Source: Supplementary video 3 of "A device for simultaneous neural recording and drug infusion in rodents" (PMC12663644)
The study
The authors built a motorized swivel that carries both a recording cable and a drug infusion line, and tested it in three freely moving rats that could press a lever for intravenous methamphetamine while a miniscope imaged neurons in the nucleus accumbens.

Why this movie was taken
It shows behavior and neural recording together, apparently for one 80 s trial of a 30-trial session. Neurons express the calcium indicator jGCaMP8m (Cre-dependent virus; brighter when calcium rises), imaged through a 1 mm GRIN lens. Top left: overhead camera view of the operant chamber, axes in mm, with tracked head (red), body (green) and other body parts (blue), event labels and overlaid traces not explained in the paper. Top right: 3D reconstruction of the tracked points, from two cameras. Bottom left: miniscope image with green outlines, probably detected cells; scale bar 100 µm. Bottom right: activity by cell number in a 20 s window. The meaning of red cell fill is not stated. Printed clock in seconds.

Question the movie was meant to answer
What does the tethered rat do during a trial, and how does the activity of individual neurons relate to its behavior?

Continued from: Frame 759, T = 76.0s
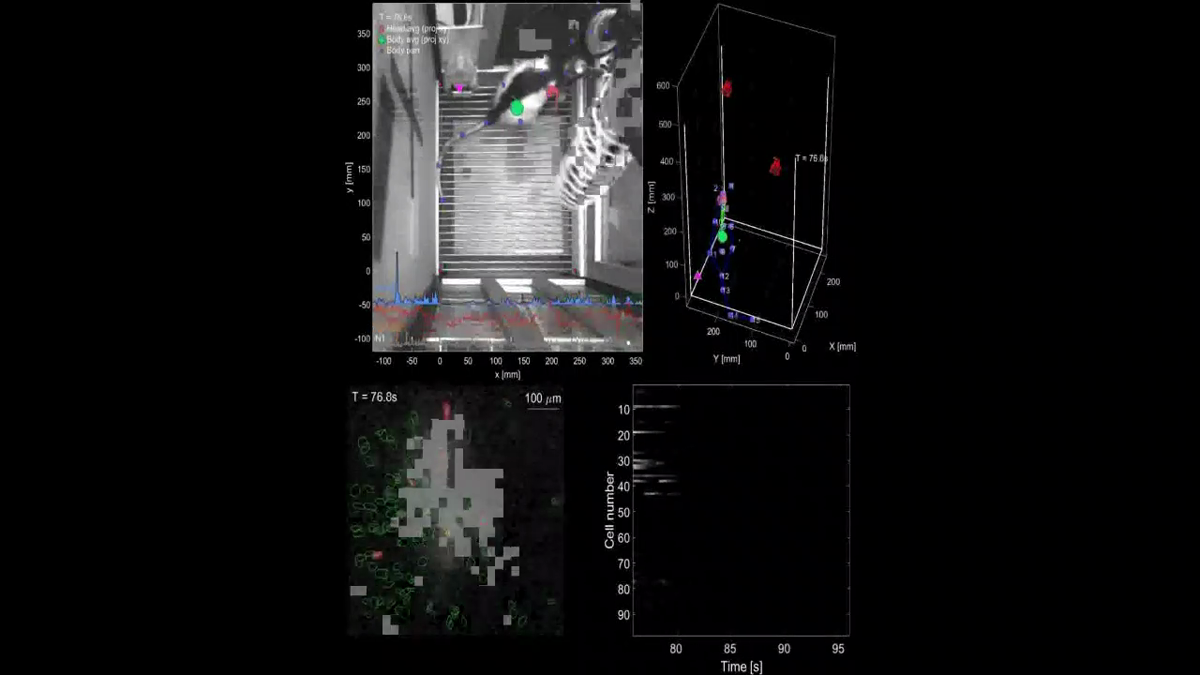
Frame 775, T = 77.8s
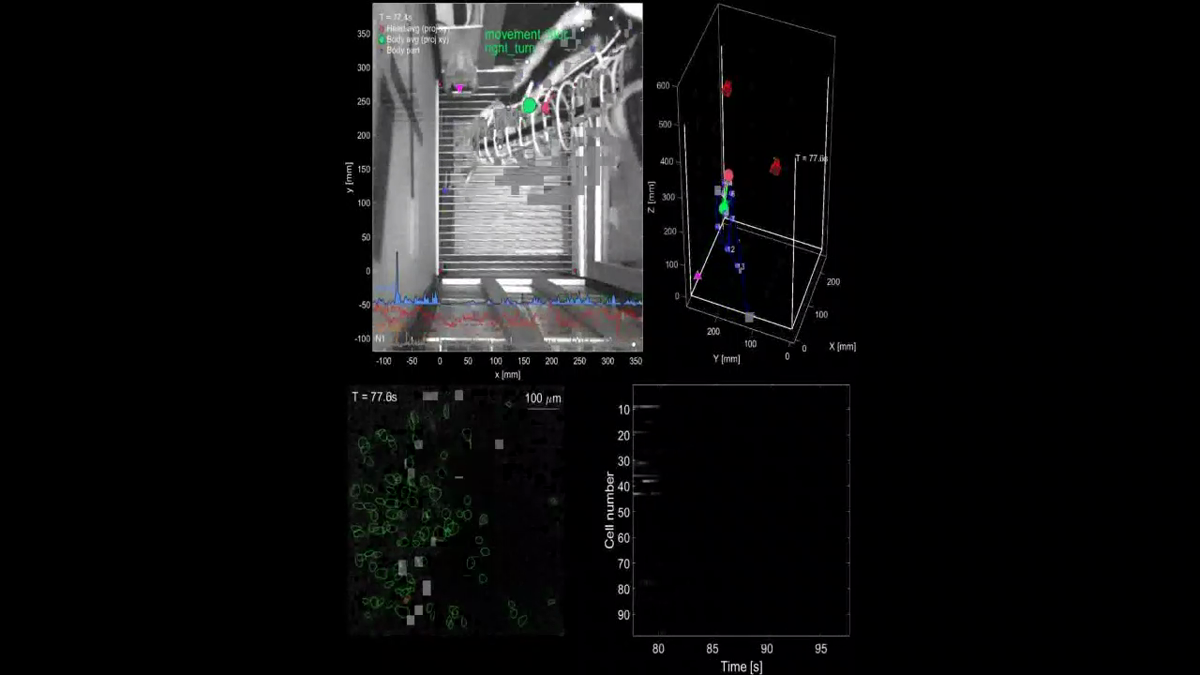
The rat completes its rear in the end-wall corner and turns while upright, as the small accumbens group active at the start of the rise falls quiet. The 3D track lifts the head and then the trunk, with "rearing" tagged by 76.6 s and the head at a first peak of about 200 mm near 77.4 s. "right_turn" follows by 77.8 s with the head still high, so this looks like continued upward exploration, without any legible press.

At least four scattered cells are filled at 76.2 s. By 76.6 s little but the marginal cell clearly remains, and it fades by about 77.0 s. Loss of most activity before the peak argues against coding of the raised posture. It fits preparing or launching the rise better, as near 53 and 67 s, though the rears without such a group show it is not required. Row 19 fades a second or so after the marginal cell's fill, as other rows do after theirs, so that match still holds. A low cell glows faintly from about 77.0 s, possibly cell 43, whose row starts then, but too weakly to link to the turn.

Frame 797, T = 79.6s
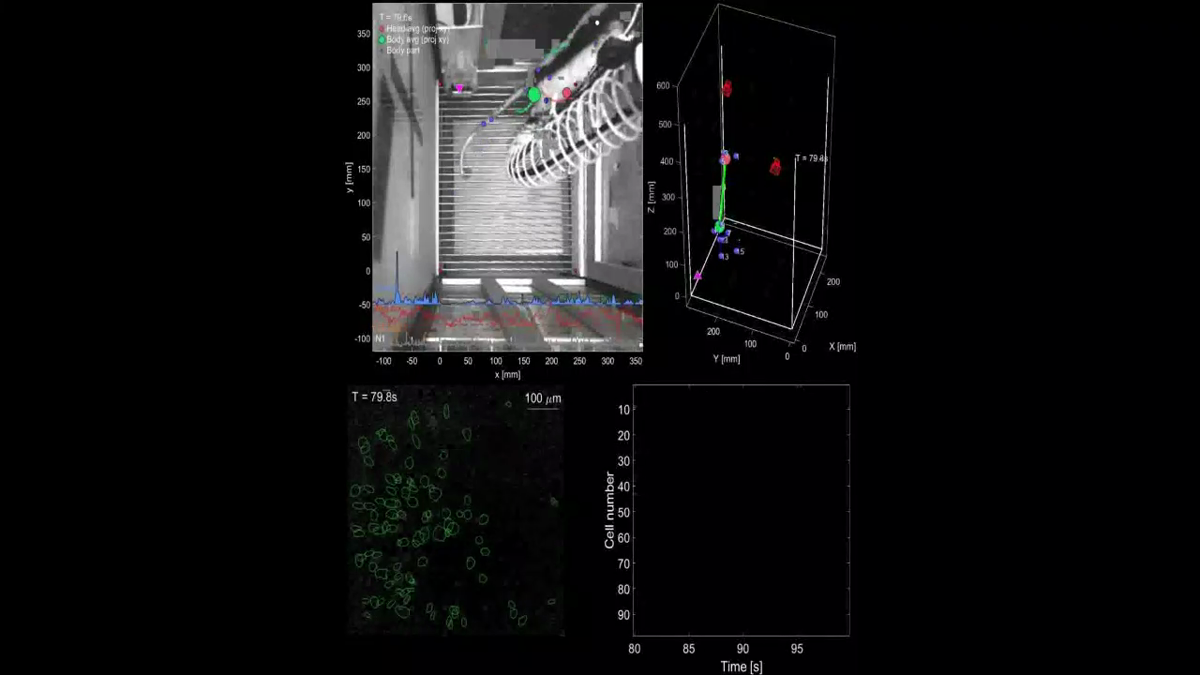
The rat ends the recording still exploring upward in the end-wall corner, while the imaged accumbens falls back to very sparse activity. After the right turn, its head swings the other way, tagged "left_turn" by about 78.2 s, dips to about 170 mm and movement briefly stops near 79.0 s. The head then swings back and rises again to about 200 mm by 79.8 s, matching its first peak. No press is evident, and with the houselight already off this is probably between trials.

The low cell's faint glow is gone by 78.2 s. A mid-field cell lights near 78.6 s, plausibly cell 38, whose row is then among the brightest, and no fill is clear by 79.8 s. If so, cell 38 fires during a rear away from the port, further weakening port coding. The renewed rise evokes no visible group, so stretching higher does not require one. The activity panel's blankness beyond 80 s is the recording's end, not neuronal silence.

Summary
In rodents generally, accumbens neurons turn cortical and limbic input, under dopamine's influence, into decisions to approach, wait or explore. The tags show a trial running from "houselight_on" at 5.0 s to "houselight_off" near 75.2 s, with "lever_on" at 10.0 s. The rat checked the probable food port (3–6, 20–26.5 and 65–72 s), always tagged without a pellet, the lever corner (8–9.5 and 39–47.5 s) and a sipper on the side wall (34.5–38.5 and 48–57.5 s). Near 44.3 s a "foodlever" press started a cue light and a pump that ran about 4 s, and the lever went off. Sustained rearing appeared only from about 55 s.

Throughout, jGCaMP8m reported sparse activity: of nearly 100 detected cells, about three rows were active at a typical moment and nine or so at most. Individual cells held bouts for seconds, probably through repeated firing. The whole-field brightenings tracked the number of active cells only weakly, so they are poor evidence of recruitment.

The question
The movie answers the behavioral half well and the neural half partly. The rat walks, runs, turns, stays at the port and sipper, presses once and rears fully despite the tether. The pump's contents are not shown, so the infusion is likely and not proven. Some cells follow behavior beyond single coincidences. Cell 20 is active around faster movement (12.2, 65.4 s), cell 19 while the head is on the sipper's side of the chamber (46.9, 76.0 s), and cell 38 mostly at the port (70.1 s), though also elsewhere. Cell 29's two bouts outlast any single action. The press at 44.3 s and the high rear at 79.6 s recruit almost no detected cells. With one trial, chosen cells and few bouts, this is suggestive and not established tuning.

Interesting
1. Cells 19 and 20 lie side by side but relate to different things. Cell 20's activity rises and falls with body speed (correlation 0.45), and cell 19's with being on the sipper's side (0.53); neither value was reached when activity was shifted in time. Cue-evoked accumbens excitations predict approach vigor in rats (PMC8376296), so cell 20 could carry invigoration. The correlations are clear here; the meaning is a guess. Fit speed, place and cue models across all 30 trials, and check for crosstalk between neighbors.

2. Small groups of cells activate before or at the start of rears near 55, 68 and 76 s, then mostly quiet before the rear peaks. Shared excitatory input may help launch exploration. Confidence is low, because the rear near 60 s had no group. Test against time-shuffled data, then silence inputs optogenetically.

3. The head is above about 120 mm for about 1 s before 48 s and about 12 s afterwards; the long rears begin about 11 s after the pump starts. Methamphetamine could promote this, but reward, loss of the lever or elapsed time could too. The increase is clear; the cause is very uncertain. Compare drug, saline and uninfused trials, with dopamine sensor imaging and receptor antagonists.

